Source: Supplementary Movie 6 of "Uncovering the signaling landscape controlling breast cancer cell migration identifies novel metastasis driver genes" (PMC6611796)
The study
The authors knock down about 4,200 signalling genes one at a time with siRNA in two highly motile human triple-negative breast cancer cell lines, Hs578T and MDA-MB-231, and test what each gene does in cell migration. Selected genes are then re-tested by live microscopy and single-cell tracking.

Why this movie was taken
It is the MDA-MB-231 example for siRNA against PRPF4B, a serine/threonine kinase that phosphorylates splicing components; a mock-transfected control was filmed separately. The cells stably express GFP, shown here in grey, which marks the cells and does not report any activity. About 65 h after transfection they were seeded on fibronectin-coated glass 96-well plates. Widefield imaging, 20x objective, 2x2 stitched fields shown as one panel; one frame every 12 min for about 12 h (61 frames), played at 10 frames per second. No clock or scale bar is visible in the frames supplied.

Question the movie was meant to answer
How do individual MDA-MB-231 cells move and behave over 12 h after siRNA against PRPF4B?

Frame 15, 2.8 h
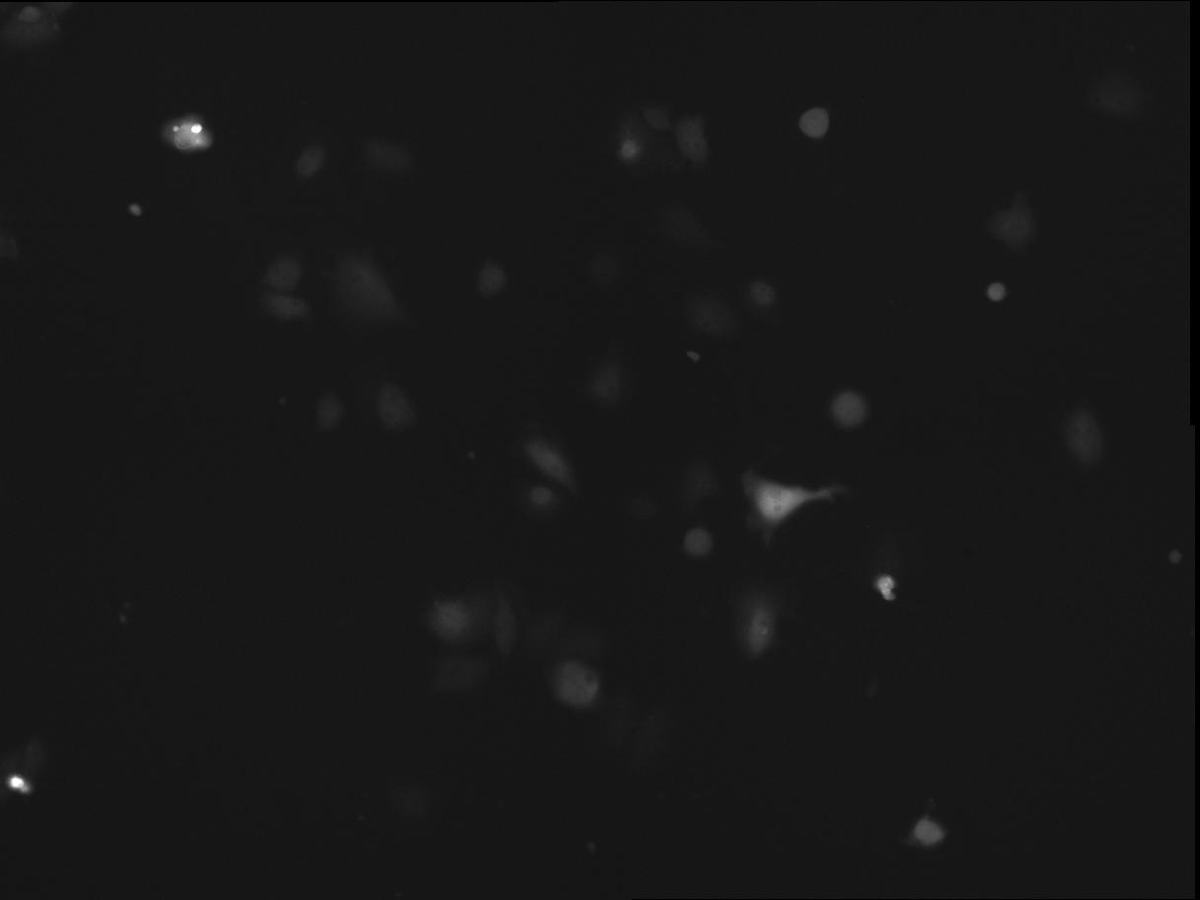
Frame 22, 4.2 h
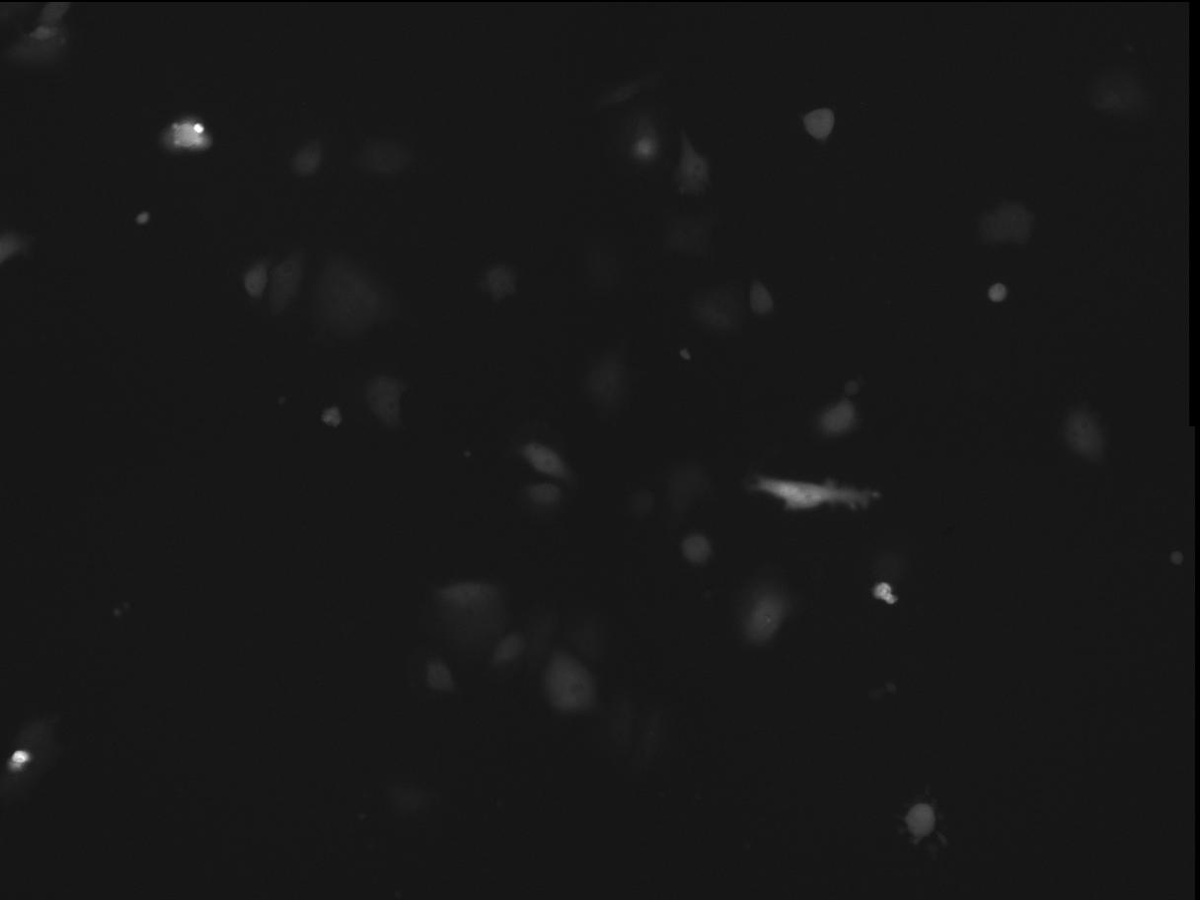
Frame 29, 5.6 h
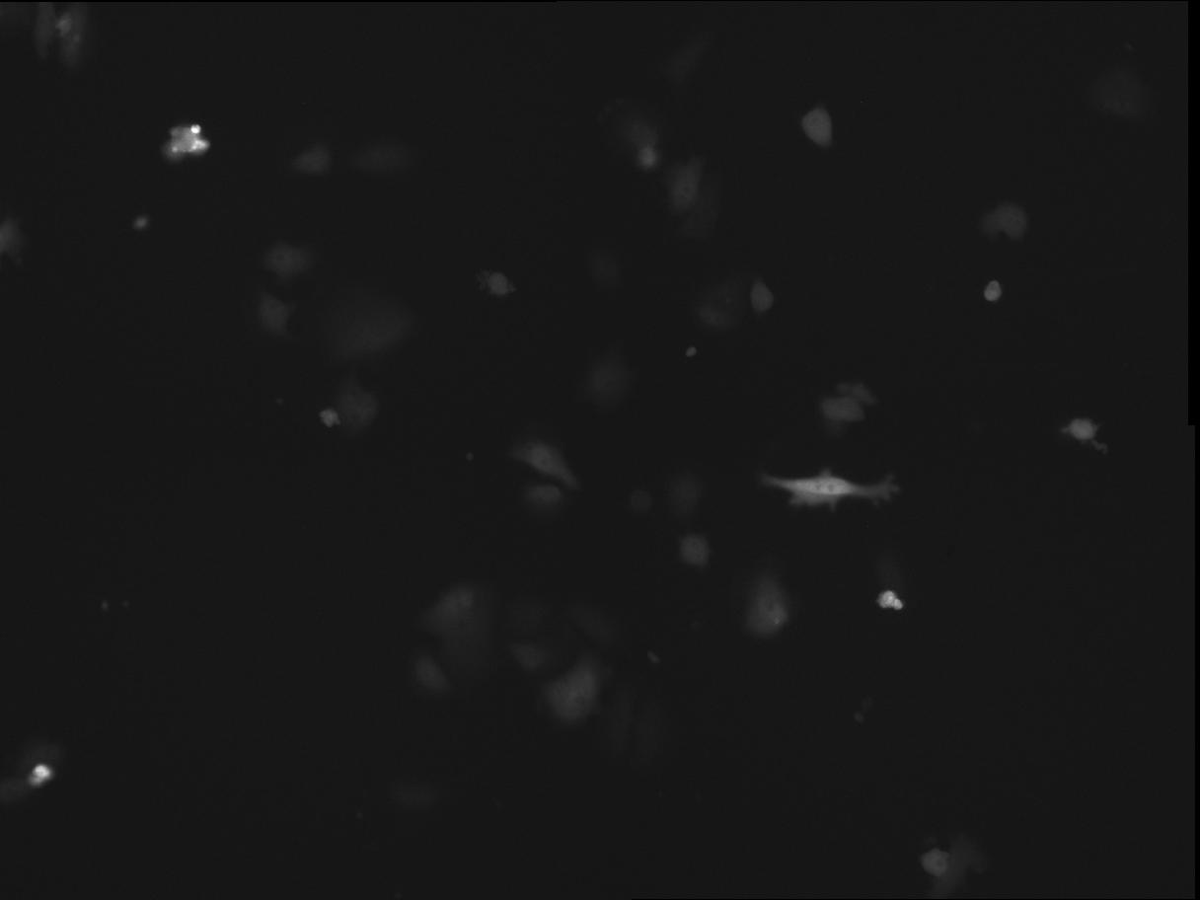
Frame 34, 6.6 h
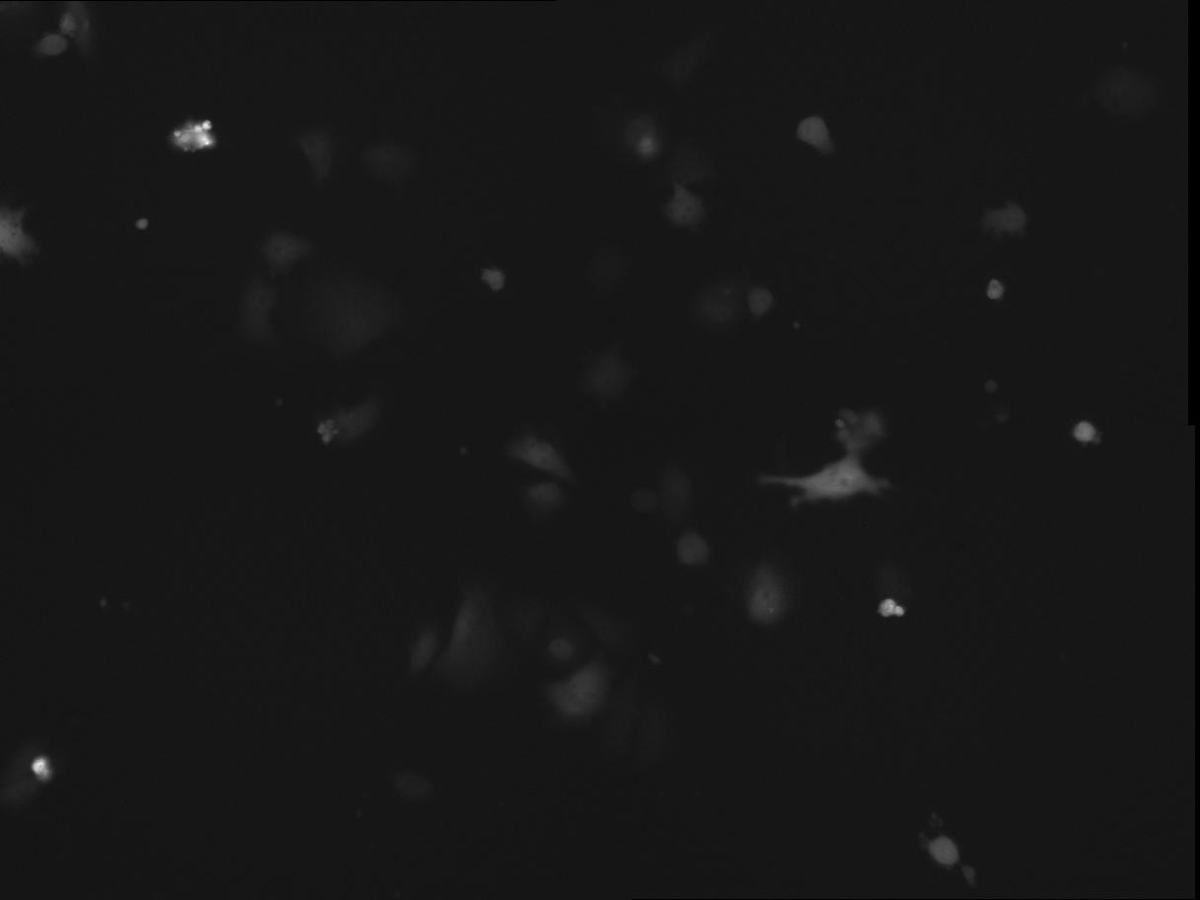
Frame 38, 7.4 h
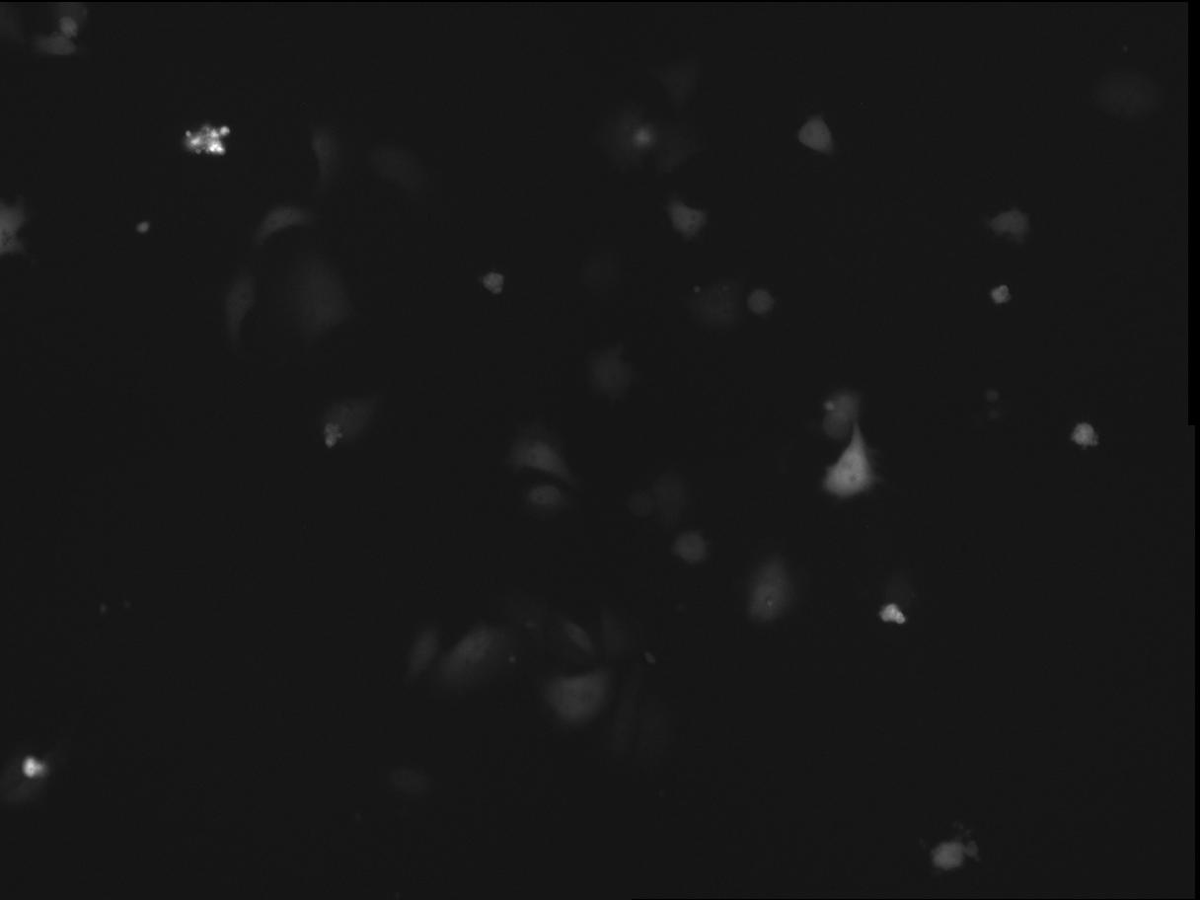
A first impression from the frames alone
Two cells stay compact for hours, show no clear division, then flatten into large dim single discs at a similar time. Seen: the bright cell's neighbour rounds by 1.6 h. It grows a small lobe from about 4 h, is briefly irregular at 6.4-6.8 h and shows two smooth lobes at 7.2 h. It is one compact body at 7.8-8.4 h, then a much wider, dimmer disc from 8.6 h to the end. A cell near the top of the field is compact from 0 h, with some oval or angular phases, and also becomes broad and dim around 8.8-9.6 h. No stable pair of equal daughters is seen. Known: PRPF4B (PRP4K) has been reported at kinetochores with a role in the spindle checkpoint, and loss of splicing factors can disturb mitosis through mis-spliced mitotic transcripts. Inference: failed cytokinesis or mitotic slippage could leave one large, probably tetraploid cell. The notes read this only as adhesion loss and respreading. Simple detachment and respreading remains at least as likely, and checkpoint loss alone would predict a short mitosis, not a long one.

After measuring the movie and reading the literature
One blebbing two-way split mistaken for respreading
After PRPF4B knockdown, one of the two cells the first reader paired rounded up, bubbled and split into two unequal bodies that flattened one after the other, perhaps a slow, messy division, while the other merely spread; one cell is too few to blame the missing gene, and knocking down an adhesion gene gave similar slow splits.

The decisive tests cannot be run: there is no DNA or membrane marker, no rescue and no density-matched control. What follows concerns two cells in one movie.

The first reader saw two cells stay compact and then flatten together into single discs, perhaps after failed division. Both do become wide and dim (2 of 2), but only one fits 'no division'.

The top cell never furrows. It spreads over frames 42-53, its area more than doubling while total GFP stays constant. This is slow spreading, in keeping with the round, ring-edged siPRPF4B cells in the paper (a different cell line).

The cell beside the bright cell is different. It rounds by frame 10-11, turns oval, puts out a bleb at frame 20 and blebs heavily at 28-35. At frames 36-37 it is two smooth bodies that together hold the parent's GFP, near 58:42. One flattens while the other is still a ball, and at frames 44-48 two dim patches flank the bright cell. The later 'single disc' therefore holds material from two bodies; overlapping daughters and a binucleate cell cannot be told apart, and from frame 53 only one outline is visible.

Is this an abnormally long mitosis? A check weakened my first answer. Under one shape rule the smooth-round phase is 11 frames, against 4-10 in 16 mock cells, so it is barely longer. Only the whole interval from rounding to two bodies, about 5 h, stands out, and much of that is blebbing. Compactness by itself proves nothing, since the undivided top cell is compact longer still.

Nor is it specific. Long rounding and lobed or two-body exits occur in siBUD31 (two cells, by eye), but also in siITGB1 (at least two cells) and one siBPTF cell. Since siITGB1 targets adhesion and siPRPF4B lowers adhesion components, weak adhesion explains it at least as well as mis-splicing. The paper's own test of sororin (CDCA5) intron 1 in stable PRPF4B knockdown shows no increase, though that knockdown is partial.

I put a slow, blebbing mitosis at about 0.5 for this one cell, and interphase blebbing with respreading at 0.3. The source shows the disc shape but I found no division data in what I read. The nearest paper opened reports longer mitosis after other splicing-factor losses in these lines; a review reports faster mitosis after PRP4K loss. What is left is a single-cell lead, with cause and ploidy untested.

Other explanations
1. Interphase detachment, blebbing and respreading: 0.3 for A, 0.85 for B. For: cells here are compact for hours without dividing; reduced adhesion components. Against for A: two smooth bodies with all the GFP, flattening separately.
2. Slippage to one undivided tetraploid cell (first reader): 0.15. For: late single outline; slippage known in PRP4K-depleted cells under spindle drugs. Against: two bodies at frames 36-48, no drug. A regressed furrow is counted under the best explanation.
3. Abortive apoptosis or fragmentation: 0.05. For: blebs at 33-35, a small fragment. Against: the material respreads and stays to frame 61.
4. Focus, blank frames or bleaching: rejected.
5. Sparse field, seeding stress or general siRNA toxicity as cause: not excluded; the siPRPF4B field is much sparser than mock, and two non-splicing knockdowns show long rounding too.

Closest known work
Nearest: PMC7919097 (opened, passages; shares senior author B. van de Water). SNRPD2, SNRPD3 or NHP2L1 loss in TNBC lines gives longer mitosis, DNA not distributed over two daughters and sororin intron 1 retention. Same: lines and kind of knockdown. Differs: PRPF4B is not among its nine hits. What is left as new is one siPRPF4B cell with a slow two-body exit, cause unknown.
PMC8912934 (opened, passages; review): PRP4K loss speeds up mitosis, gives lagging chromosomes, and allows slippage under spindle drugs. Same gene; cell A, if mitotic, is not fast. Its primary sources were not read.
PMC6287947 (opened, passages): live Drosophila cells lacking Sf3A2 or Prp31 stay in metaphase for hours. Different gene and organism.
PMC9406542 and PMC3741384 (abstract openings only, not opened): integrin-mediated adhesion is required for completing cytokinesis; cells in suspension become bi- or multilobular. This fits the adhesion alternative.
PMC6611796 (source): disc shape yes, division no.

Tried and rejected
My first report said the round phase was double the mock maximum and leaned on splicing; both are withdrawn. The uniform shape rule gave 11 frames for A against 4-10 in 16 mock cells; the mock cells were chosen from the detector's list, not at random, and some lost their seed. The rule lost the two siBUD31 cells (1 and 7 frames), so their long rounding, about frames 3-17 and 39-54, is by eye only and partly misshapen. One siBPTF cell scored 14 smooth-round frames, longer than A, so the length is not specific. Raw automated track counts mix compact interphase and dead cells and were not used as rates. Gaussian fits were not decisive. Halo-contaminated sums at frames 34-48 were replaced by small apertures. Fates were scored by eye, not blind. Focus drift rejected. Hs578T siPRPF4B not informative on division. No paper with mitotic duration after PRPF4B loss in MDA-MB-231 was found.

